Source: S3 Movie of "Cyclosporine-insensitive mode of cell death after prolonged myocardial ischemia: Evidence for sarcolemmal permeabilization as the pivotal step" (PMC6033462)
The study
The authors stop flow to isolated, Langendorff-perfused rabbit hearts for 60-80 min, restore it, and use confocal microscopy to follow mitochondria and the cell membrane (sarcolemma) in individual ventricular myocytes of the intact heart.

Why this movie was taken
It is from a heart given cyclosporine A (0.2 µM), which makes the mitochondrial permeability transition pore less sensitive to calcium, from 10 min before ischemia and through reperfusion. The movie shows reperfusion. Contraction is suppressed with BDM. Green is TMRM, retained by mitochondria with a membrane potential; orange is YO-PRO1, a dye normally kept out of cells that brightens on binding nucleic acids, most strongly in nuclei. A single merged view of the posterior left ventricular surface is shown. White arrows in the first frame are not explained in the available text. The field and focal plane can drift as the heart slowly changes shape. 2D images were generally taken every 15-60 s; this movie's exact interval and scale are not given.

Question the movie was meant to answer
With cyclosporine A present, do the TMRM and YO-PRO1 signals of individual myocytes change during reperfusion, and how are any changes related in time?

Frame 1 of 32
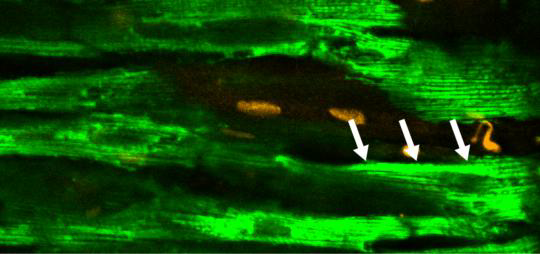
The ventricular myocytes lie side by side as long fibres packed with mitochondria. Respiration normally holds the mitochondrial inner membrane strongly negative, which powers ATP synthesis and concentrates TMRM, while an intact sarcolemma keeps YO-PRO1 off the nuclei. On reperfusion, returning oxygen lets mitochondria repolarise, but calcium overload and oxidants can open the permeability transition pore and collapse that potential. Cyclosporine A binds cyclophilin D and raises the calcium needed for opening, so the experiment probes whether mitochondrial potential and membrane integrity still fail, and in which order.

The tissue is already a mosaic. Several myocytes hold strong TMRM in fine longitudinal rows, the arrangement of mitochondria between myofibrils, and the well-energised cell at the bottom has a nucleus-shaped gap without YO-PRO1, so its sarcolemma still excludes the dye. One central myocyte has lost essentially all TMRM, and YO-PRO1 stains its cytoplasm faintly and two elongated nuclei strongly. Rabbit myocytes are often binucleate, so this is probably one permeabilised cell, though its failure preceded this frame and the order cannot be read. The thin, curved stained body nearby is probably a non-myocyte nucleus, perhaps endothelial. A smaller stained body lies against an energised myocyte, so staining that overlaps polarised mitochondria need not belong to that myocyte. Dimmer regions could be partly depolarised or simply out of focus. The arrows point to the TMRM-rich margin of a still-polarised myocyte, separated from the dead one by a thin, dim strip.

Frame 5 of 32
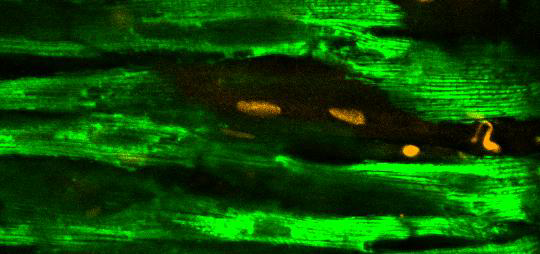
The tissue has had no time to respond: this is the opening image again with the arrows removed, matching the earlier view down to its fine noise. The apparent steadiness of the polarised myocytes therefore says nothing yet about whether their mitochondria resist pore opening, and the dead myocyte's lack of recovery is equally uninformative so far. Holding the TMRM gradient requires respiration (or ATP synthase running in reverse) to pump protons out as fast as they leak back, and a run of separate images will be needed to show that these cells sustain it.

Removing the arrows does reveal the anatomy. An intensely stained round nucleus lies in the dim strip between the dead and arrowed myocytes. It is not a new death, since an arrow partly covered it before. It is compact and rounder than the dead myocyte's nuclei, so it probably belongs to an interstitial or vascular cell, though a condensed myocyte nucleus is possible.

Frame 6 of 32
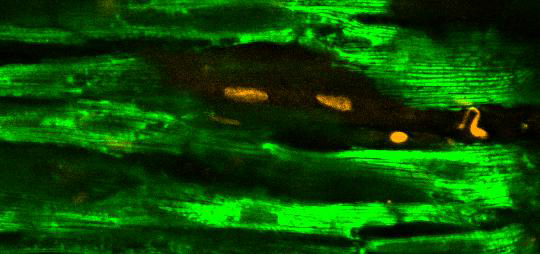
No myocyte visibly changes state over this interval. The whole tissue shifts together as the heart slowly changes shape, and once that is allowed for, each cell keeps its previous TMRM and YO-PRO1 signals. In the arrowed myocyte, the boundary between the TMRM-rich margin and the dim interior does not advance, so there is no sign of depolarisation spreading through the cell. Whether that interior is partly depolarised or lies outside the focal plane remains open. The well-energised myocyte below still excludes YO-PRO1 from its nucleus-shaped gap.

The dead myocyte's two nuclei and the round nucleus stain as before, and no further nucleus takes up dye. Injury therefore remains confined to the cells already affected. In heart muscle generally, high calcium and acidity close gap junctions, which may help isolate a dead cell from living neighbours, but coupling is not measured here.

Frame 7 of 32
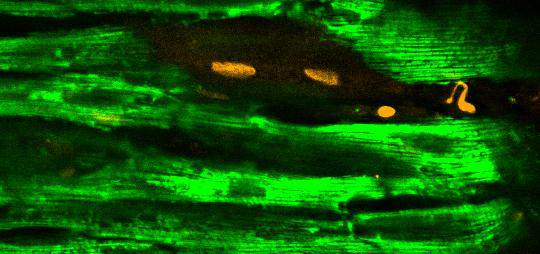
The myocytes again keep the states they had. The heart has shifted further, and once that movement is followed, no polarised cell has lost its TMRM and no new myocyte nucleus has taken up YO-PRO1. The arrowed myocyte even shows slightly more resolved mitochondrial rows reaching inward from its TMRM-rich margin. Because this came with tissue movement, a small change of focal plane is more likely than mitochondria repolarising, and it modestly favours the view that part of the dim interior simply lies out of focus.

The shift also brings more of the deeper-lying neighbours at the lower edge into view. They retain TMRM in longitudinal rows without stained nuclei, so the energised population extends beyond the cells followed so far. The dead myocyte keeps its two stained nuclei and shows no TMRM recovery. The tiny TMRM-positive spot now visible near the round nucleus is probably a structure moving into focus, not a recovering cell.

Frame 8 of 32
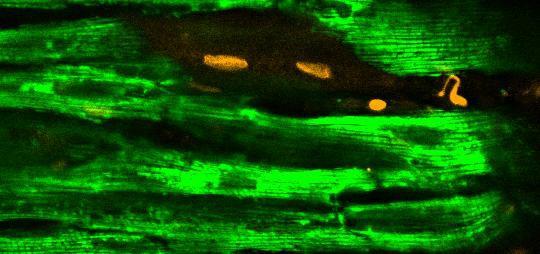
The tissue is still in a standoff: energised myocytes maintain their potential, and the dead one stays dead. Allowing for another small shift of the heart, the arrowed myocyte keeps its TMRM-rich margin and the mitochondrial rows that run inward from it. The well-energised cell below keeps both its TMRM and its unstained nuclear gap. Persistence over successive frames argues against sustained pore opening in these cells, though brief openings between images, or in single mitochondria, could be missed.

The dead myocyte's two nuclei stay stained and its mitochondria do not repolarise. The round nucleus is also unchanged, but faint YO-PRO1 lies on either side of it along the dim strip, as it did in the previous frame. This could be the cytoplasm of an elongated permeabilised cell, so a condensed myocyte nucleus remains possible. The small TMRM-positive spot beside it has dimmed, but with this tissue movement, that cannot be read as depolarisation.

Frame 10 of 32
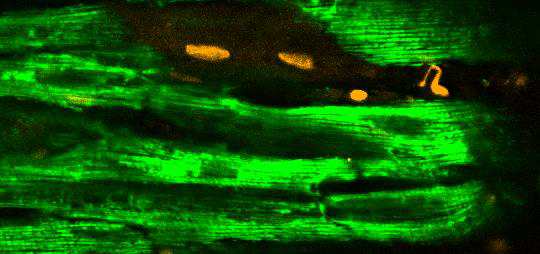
No myocyte crosses from energised to depolarised here. Once the heart's continuing steady shift is followed, the arrowed cell keeps its TMRM-rich margin and its dimmer interior with the same boundary. The well-energised cell below it keeps its dense mitochondrial rows and unstained nuclear gap. Its blunt, stepped end, probably near an intercalated disc, also stays sharply outlined, with no TMRM loss starting there and moving inward. A wave of depolarisation slow enough to span several images should have shown as a moving front, and none appears.

The dead myocyte's two nuclei and the round nucleus remain stained without spreading to neighbours. The tiny YO-PRO1-positive speck at the energised cell's end has also persisted unchanged while that cell stays polarised, so it is probably debris or a small extracellular fragment rather than early membrane leak. With no new failure yet, the order of TMRM loss and YO-PRO1 entry still cannot be read.

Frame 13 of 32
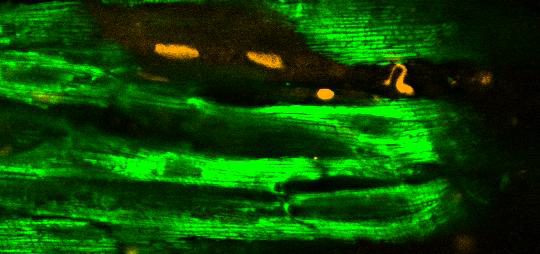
The surviving myocytes continue to hold mitochondrial potential as the heart keeps shifting steadily. Followed along with that movement, the arrowed myocyte keeps its dense TMRM margin, and an oval gap among its mitochondria near one end stays free of YO-PRO1. The gap could be an unstained nucleus or a place where the mitochondrial rows dip out of the optical section, so it does not prove that this sarcolemma excludes the dye. A faint oblique streak of YO-PRO1 beside the gap, no stronger than in preceding images, adds to that doubt: it could be the edge of a weakly stained nucleus or a thin interstitial cell overlapping the myocyte. The membrane is better established as intact in the well-energised cell below, whose sharply outlined nuclear gap carries no dye.

The polarised myocyte on the other side of the dead cell is equally informative: its mitochondrial rows run right up to a sharp border with the YO-PRO1-stained cytoplasm, and that border does not move. Whatever calcium or metabolites might pass between them, there is no visible spread of failure. The dead cell's two nuclei, the round nucleus and the curved nucleus all keep their shape and staining. With no cell failing, the order of TMRM loss and dye entry remains untested.

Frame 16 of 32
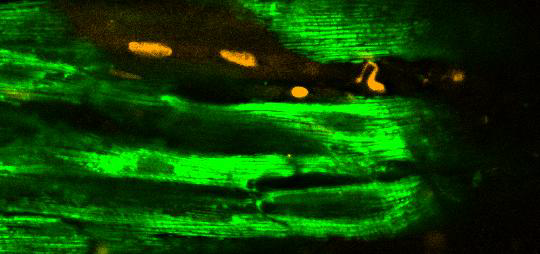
The myocytes did not visibly change state: each polarised cell kept its TMRM through another steady shift of the heart, and no new myocyte nucleus clearly took up YO-PRO1. The oval gap in the arrowed myocyte looks a little broader and softer-edged but stays unstained. A slightly different optical section explains this better than local mitochondrial loss, since the rows around it remain densely polarised. The faint YO-PRO1 streak beside the gap stays close to its earlier strength, so it gives no sign yet of progressive dye entry.

The thin, bent nucleus lies in the dim strip between two energised myocytes, with its bend against one and its thicker end near the other. That position and shape suit an endothelial cell or pericyte of a capillary, so the vessel wall has probably lost membrane integrity here while the adjoining myocytes retain their mitochondrial potential. YO-PRO1 has evidently reached this strip, which makes poor dye delivery an unlikely reason for the absence of strong nuclear staining in the neighbouring myocytes. The dead myocyte still shows no mitochondrial recovery.

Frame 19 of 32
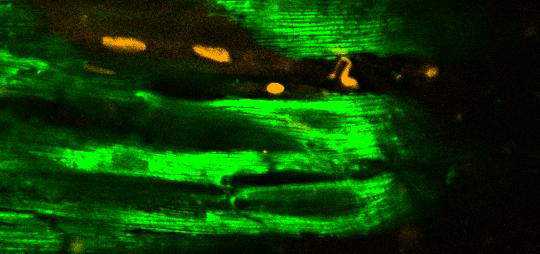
The arrowed myocyte gives the first hint that its sarcolemma may be starting to leak. The faint oblique streak of YO-PRO1 beside its oval gap was steady through the earlier images of this interval, then brightened by about 40% in the last one, beyond its earlier fluctuations, while the dead myocyte's nuclei barely changed. The streak is elongated like the margin of a nucleus caught at the edge of the optical section. If it belongs to this cell, dye is beginning to reach the nucleic acids while the mitochondria around it remain strongly polarised.

One brighter image is not decisive, however. A thin permeabilised interstitial or capillary cell moving slightly into focus could look the same, and the oval gap itself stays unstained. Whether the streak keeps growing will separate these possibilities.

Elsewhere nothing fails: after allowing for the heart's continued shift, the other polarised cells keep their TMRM, and the dead cell keeps its two stained nuclei without mitochondrial recovery.

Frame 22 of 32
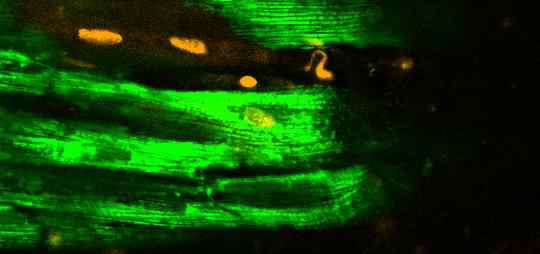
The arrowed myocyte is taking up YO-PRO1 while its mitochondria stay energised: the oblique streak widens step by step into a stained oval nucleus, and mitochondria around it keep strong TMRM. A faint haze of YO-PRO1 also spreads through the cytoplasm around that nucleus, roughly doubling by the end of the interval, with no such rise in the well-energised cell below. Together they make a leak in this cell's own sarcolemma more likely than an overlapping interstitial nucleus, and place membrane failure before mitochondrial depolarisation.

The cell is moving as well. Its stained nucleus draws back by roughly half a nuclear length or more relative to the dead myocyte's nuclei, its TMRM-rich end retracts, and the former oval gap and part of the dim interior fill with polarised mitochondrial rows. Shortening would explain all three, because a shortening myocyte thickens and pushes more of itself into the optical section. Calcium entering through the leak could drive it despite BDM. The same movement could bring an already stained nucleus into focus, so part of the nuclear brightening may be optical.

Neighbouring myocytes show no new nuclear staining. Whether the arrowed cell's TMRM now falls will be the test.

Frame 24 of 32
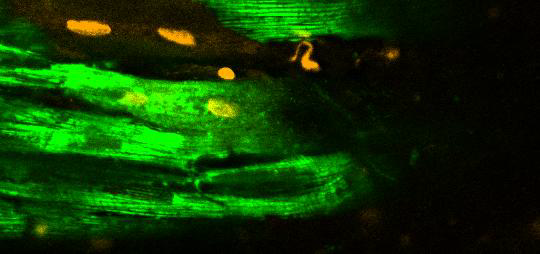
The arrowed myocyte is now failing, and the order is readable: its sarcolemma leaks YO-PRO1 first, the cell shortens sharply, and its mitochondria lose TMRM afterwards. In one image interval the first stained nucleus jumps back by almost a nuclear length relative to the dead cell's nuclei, pulling the round interstitial nucleus part of the way with it, while the structures below stay put. That local movement points to contracture of this cell despite BDM rather than drift. At that moment TMRM around the nucleus is still at its strongest.

A second stained nucleus appears along the cell's axis, spaced much like the dead cell's pair, so both are probably this myocyte's own. The shortening also brings new mitochondrial rows into the optical section, so this nucleus may have come partly into focus, though it continues to brighten. Only in the next image does TMRM fall, by about 40% around the first nucleus and most at the cell's free end, while mitochondria near the second nucleus remain polarised. The first nucleus stays sharp as TMRM fades, which argues against focus loss alone.

Probably calcium flooding through the leak drives both shortening and depolarisation, overwhelming cyclosporine's protection of the pore. Sarcolemmal depolarisation would also lower TMRM somewhat, so pore opening is not proven. Neighbouring myocytes keep their TMRM over most of their length and show no comparable nuclear staining. The well-energised cell's tip dims where it meets the failing one, most simply because it was displaced out of the optical section.

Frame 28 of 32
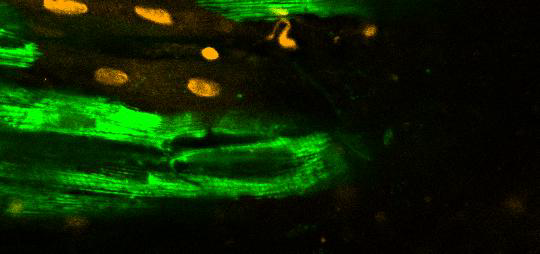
The arrowed myocyte completes its collapse: about two-thirds of its remaining TMRM disappears within a single image interval, and the next image leaves only scattered polarised specks, which then fade. Because its nuclei and cytoplasm were already stained, this supports sarcolemmal leak before mitochondrial failure. The cell now matches the long-dead myocyte, with two stained nuclei in faintly stained cytoplasm, which supports both nuclei belonging to it.

The loss began at the free end one image earlier, and then mitochondria along the whole length fell by a similar fraction, leaving a last granular patch between the nuclei. A fast depolarisation wave and a cell-wide trigger would look alike at this sampling. Calcium entering through the leak probably exceeds even the raised threshold for pore opening, since in isolated cardiac mitochondria cyclosporine A delays opening rather than abolishing it (PMC6770067). Loss of cytosolic substrates through the leak could contribute, and TMRM alone cannot separate these causes.

The collapse stops at the cell's borders. Its end-to-end neighbour keeps TMRM up to a sharp, stepped edge, probably at an intercalated disc, and the well-energised cell alongside keeps its unstained nuclear gap. Nuclear spacing does not shrink and the first nucleus relaxes slightly back, so contracture had already finished before the potential was gone.

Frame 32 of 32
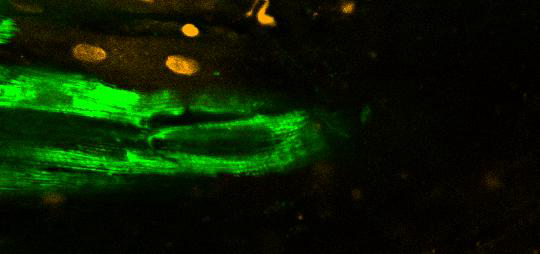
The failed myocyte has settled into the same end state as the first dead one. Its mitochondria stay depolarised, its two nuclei stay stained in faintly YO-PRO1-positive cytoplasm, and their spacing holds, so there is neither recovery nor visible further contracture. Pore opening can be transient in living cells, but a leaky sarcolemma would keep calcium high and let substrates escape, so repolarisation is unlikely.

Failure still does not spread. Through the continuing drift, the adjoining myocyte keeps dense TMRM and its unstained nuclear gap, and the end-to-end neighbour stays polarised at its stepped edge until it nears the edge of the view.

In the one myocyte caught failing, YO-PRO1 entry therefore preceded TMRM loss despite cyclosporine A, making mitochondrial collapse more likely a consequence of membrane failure than its cause. Undetected earlier pore opening in a few mitochondria remains possible, and without an untreated heart the drug's effect on survival cannot be judged.

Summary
Ventricular myocyte mitochondria use respiration to maintain the potential that drives ATP synthesis and retains TMRM, while an intact sarcolemma limits calcium entry and excludes YO-PRO1. Cyclosporine A raises the calcium needed to open the permeability transition pore but does not repair the sarcolemma. Times are frame numbers because the interval is not given, and frames 1-5 are a single image.

At frame 1 the reperfused tissue was already a mosaic: one myocyte lacked TMRM and had two stained nuclei, while others remained energised. Through frame 18 the tissue drifted without a clear new failure, although a faint YO-PRO1 streak overlapped the arrowed myocyte. The streak brightened at frame 19 and became a stained nucleus by frame 22, with dye also in the surrounding cytoplasm and TMRM still strong. The cell shortened abruptly by frame 23, when a second stained nucleus appeared, and TMRM began to fall only at frame 24. Most potential was lost by frame 25 and nearly all by frame 26, with no recovery by frame 32. The adjoining myocyte below stayed polarised, with an unstained nuclear gap. Calcium entering through the leak probably drove shortening and collapse, but calcium was not measured.

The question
Yes, both signals change: YO-PRO1 enters the arrowed myocyte before TMRM is lost, despite cyclosporine A. Frames 6-18 give the polarised baseline, frames 19-22 the dye entry among polarised mitochondria, frame 23 the shortening with TMRM still high, frame 24 the first TMRM loss, and frames 25-32 the sustained collapse. Dye entry leads by about four images.

The movie answers the question partly. The order is readable in this one cell, but the first dead myocyte failed before recording and the others seen did not fail. Shortening brings new parts of the cell into focus, which blurs the exact onset of dye entry. In the study's S2 movie, apparently from an untreated heart, the failing myocyte loses most of its TMRM within about one image of the first clear YO-PRO1 rise, and in its S5 movie, labelled as control, most of the YO-PRO1 rise follows TMRM loss. The longer delay here fits cyclosporine holding the pore shut for a time after the membrane leaks. One or two cells per condition and different display settings cannot establish that, nor whether the drug improves survival.

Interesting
1. The cell shortened after dye entry was visible but before TMRM fell, while its mitochondria could still make ATP. Calcium entering through the leak may fuel contracture, which could tear the sarcolemma further. Confidence is high for the order of shortening and TMRM loss, moderate for dye entry coming first. A calcium indicator with fast z-stacks, and a higher dose of contraction blocker, would test this.

2. The curved nucleus, and probably the round one, belong to permeabilised non-myocytes beside myocytes that were still energised. Capillary cells may fail earlier than adjacent myocytes, perhaps impairing reflow. Confidence is moderate for the curved nucleus and low for the round one. Endothelial and pericyte labels, with a flow tracer, would identify these cells and test perfusion.

3. Collapse stopped at the cell's borders, and the end-to-end neighbour stayed polarised while in view. In other work, gap junctions can carry hypercontracture between reperfused myocytes (PMC8122935), so here they may have closed, or the neighbour may have buffered what came through. Confidence is high that no spread was visible but low about the mechanism. Dye transfer after laser wounding, with and without gap-junction blockers, plus calcium imaging, would help distinguish these.

